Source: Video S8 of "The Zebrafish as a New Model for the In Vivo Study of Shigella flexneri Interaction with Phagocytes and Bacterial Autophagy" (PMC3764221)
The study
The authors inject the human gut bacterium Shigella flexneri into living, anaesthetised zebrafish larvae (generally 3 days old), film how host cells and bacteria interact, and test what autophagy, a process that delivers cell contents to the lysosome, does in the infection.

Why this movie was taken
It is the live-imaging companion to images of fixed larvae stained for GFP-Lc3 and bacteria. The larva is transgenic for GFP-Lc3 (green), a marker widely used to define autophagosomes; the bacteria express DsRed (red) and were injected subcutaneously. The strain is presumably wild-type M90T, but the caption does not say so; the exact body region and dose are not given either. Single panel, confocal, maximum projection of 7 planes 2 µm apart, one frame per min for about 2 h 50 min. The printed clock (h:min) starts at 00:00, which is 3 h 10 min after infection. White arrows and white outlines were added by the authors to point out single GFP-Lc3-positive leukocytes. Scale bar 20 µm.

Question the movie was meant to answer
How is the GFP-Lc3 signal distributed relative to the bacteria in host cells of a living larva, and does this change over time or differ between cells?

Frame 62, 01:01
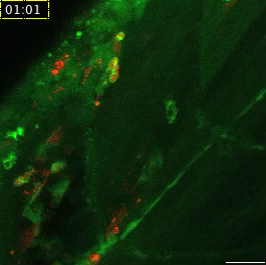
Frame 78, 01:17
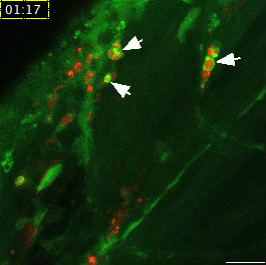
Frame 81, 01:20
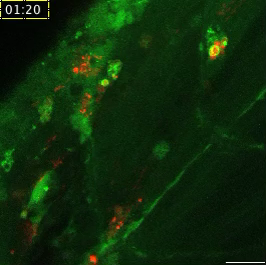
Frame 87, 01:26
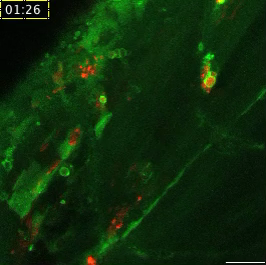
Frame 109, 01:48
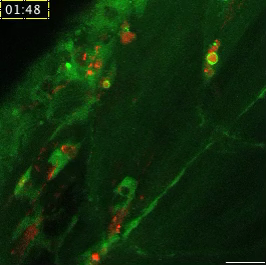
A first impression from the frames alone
Rod-like bacteria spread out inside what may be one large cell, without Lc3 coats. A few compact DsRed bodies at 00:53–01:07 become a looser group of many short rods by 01:20, then rods and branching chains by 02:28–02:49. At 02:34 a diffuse Lc3 contour roughly 25 µm across encloses part of the group. The notes explain the first gathering by cell arrival but not the later change from compact to scattered rods, which stay together for over 90 min. In cultured cells Shigella leaves its vacuole and multiplies in the cytosol, so this could be cytosolic escape or growth that avoids Lc3. Loosening of a packed phagosome, or several overlapping cells, could also explain it.

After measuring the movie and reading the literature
Packed bacteria loosen without Lc3 coats or growth
In one spot in the skin of one living zebrafish larva, two tightly packed clumps of Shigella drift next to rods that were already there and loosen over about an hour into separate short rods, with no detectable autophagy-marker coat and no sign that the bacteria multiply.

What cannot be tested comes first: this movie has no marker for the host cell, its membrane, vacuole rupture or bacterial viability, and no secretion mutant was filmed in the Lc3 line. The claim rests on one group of bacteria in one larva. The one interpretive test that could be run, growth, came out negative.

The reader saw a real change. Between 00:50 and 00:58 two compact red bodies come into view in the skin near the muscle edge. They drift about 13 µm and by 01:20 lie against rods that were at that spot from the first frame. The looser group at 01:20 is therefore partly a merger. The compact bodies do loosen: at a fixed threshold the share of red in bulky objects falls from 0.70 to 0.24. Dimming could mimic that, but a measure on the brightest 120 pixels falls from 0.69 to 0.08, while rods in a muscle fibre stay unchanged. The timing depends on the measure; some loosening is present by 01:30 and most is complete by 02:10.

No Lc3 coat was detected: bright rims on 0 of 31, 0 of 124 and 3 of 207 object sightings in three periods, no more than shifted positions give. The same approach finds coated cells elsewhere.

Growth is not supported. Red falls from 26.4k before the merger to 17.8k, while stationary bacteria brighten, so bleaching is not the reason. Resolved spots do not increase. S7 shows what growth looks like here. Killing, loss from the focal slab or removal by visiting cells could explain the fall.

The contour at 02:34 lasts one frame and is probably a passing leukocyte. A dim round domain about 20 µm wide persists under the group, compatible with one cell but not proof.

My preferred reading, inferred, is that a motile, probably phagocytic cell brought in packed, Lc3-negative bacteria, which then loosened. Overlapping cells remain a serious rival. Macrophage death is a lesser one: it scatters bacteria in S5, Fig 3C and Fig S3A, but in Fig 3C within about two minutes. Against generality, two static rod deposits here and both outlined clusters in S10 did not loosen.

The source paper already reports leukocytes holding bacteria without Lc3, and only a subset of Shigella recruit LC3 in cultured cells. A vesicular-to-cytoplasmic shift is reported for S. aureus in zebrafish neutrophils. What is left as new is one gradual, non-growing loosening: a modest case of a known kind.

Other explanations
1) Several overlapping or adjoining cells in a 7-plane projection that drift apart. For: local rods, many visitors (a red cell crosses the group at f124-131), no membrane marker. Against: the group stays together >80 min over a persistent round domain. About 0.27.
2) Host-cell death leaving bacteria loosely held. For: S5, Fig 3C and Fig S3A show wild-type Shigella released from bursting macrophages; total red falls. Against: in Fig 3C release takes about 2 min (01:54 to 01:56), here about 50 min, and the domain's green does not vanish. About 0.13.
3) Cytosolic escape that evades Lc3, without growth; overlaps the best explanation. For: separate, uncoated rods; Shigella is known to escape. Against: no rupture marker and no T3SS- larva in the Lc3 assay. About 0.15-0.2.
4) Cytosolic growth. Against: red falls about 32%, peaks flat; S7 shows growth in this model. <0.05.
5) Focus, bleaching or threshold artefact. Against: static controls rise, drift <=0.2 px, equal-area measure still falls. A local axial shift could explain part of the red loss. About 0.05 for the whole effect.

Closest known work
Nearest: PMC3764221, the source (opened; passages, captions, Figs 3, 4, S3, S4): Lc3-negative leukocytes with bacteria, persistence, release at death, growth in muscle. Left as new: only the gradual loosening, without growth, of one Lc3-negative group. PMC3983221 (opened, passages): in HeLa cells at 40 min only a subset of Shigella have LC3 and IcsB/Toca-1 repress it; same lack of coat, in vitro, with genetics. PMC7694021 (opened, passages): review; S. aureus in zebrafish neutrophils gradually shifts from vesicular to cytoplasmic pattern, the nearest in vivo time course, but another bacterium starting in Lc3-positive vesicles. PMC5894947 (opened, passages): Shigella-zebrafish review restating the 2013 results. PMC4820437, PMC10844605 (abstracts only): vacuolar escape in cultured cells.

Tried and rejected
Fixed rectangular ROI: contaminated by coated cells and author arrows, replaced by polygons. Fixed-threshold compactness alone: could follow dimming, so repeated with equal-area masks; my first claim that loosening came only after 01:30 did not survive it. A relative threshold fell from 0.73 to 0 but is also 0 for the fibre rods, so it is not used. Frames 124-130 left out (a red cell crosses). Peak counting cannot separate touching rods at about 0.5 µm/px. The edge ring was a weak positive control (21% of 57 objects) because its ROI caught uncoated bodies; the early upper-right sample had N=3. The 02:34 contour as the cell's own outline was rejected. Whether the f124-131 visitor removed bacteria is unsettled: red 22.0k before, 19.9k after.

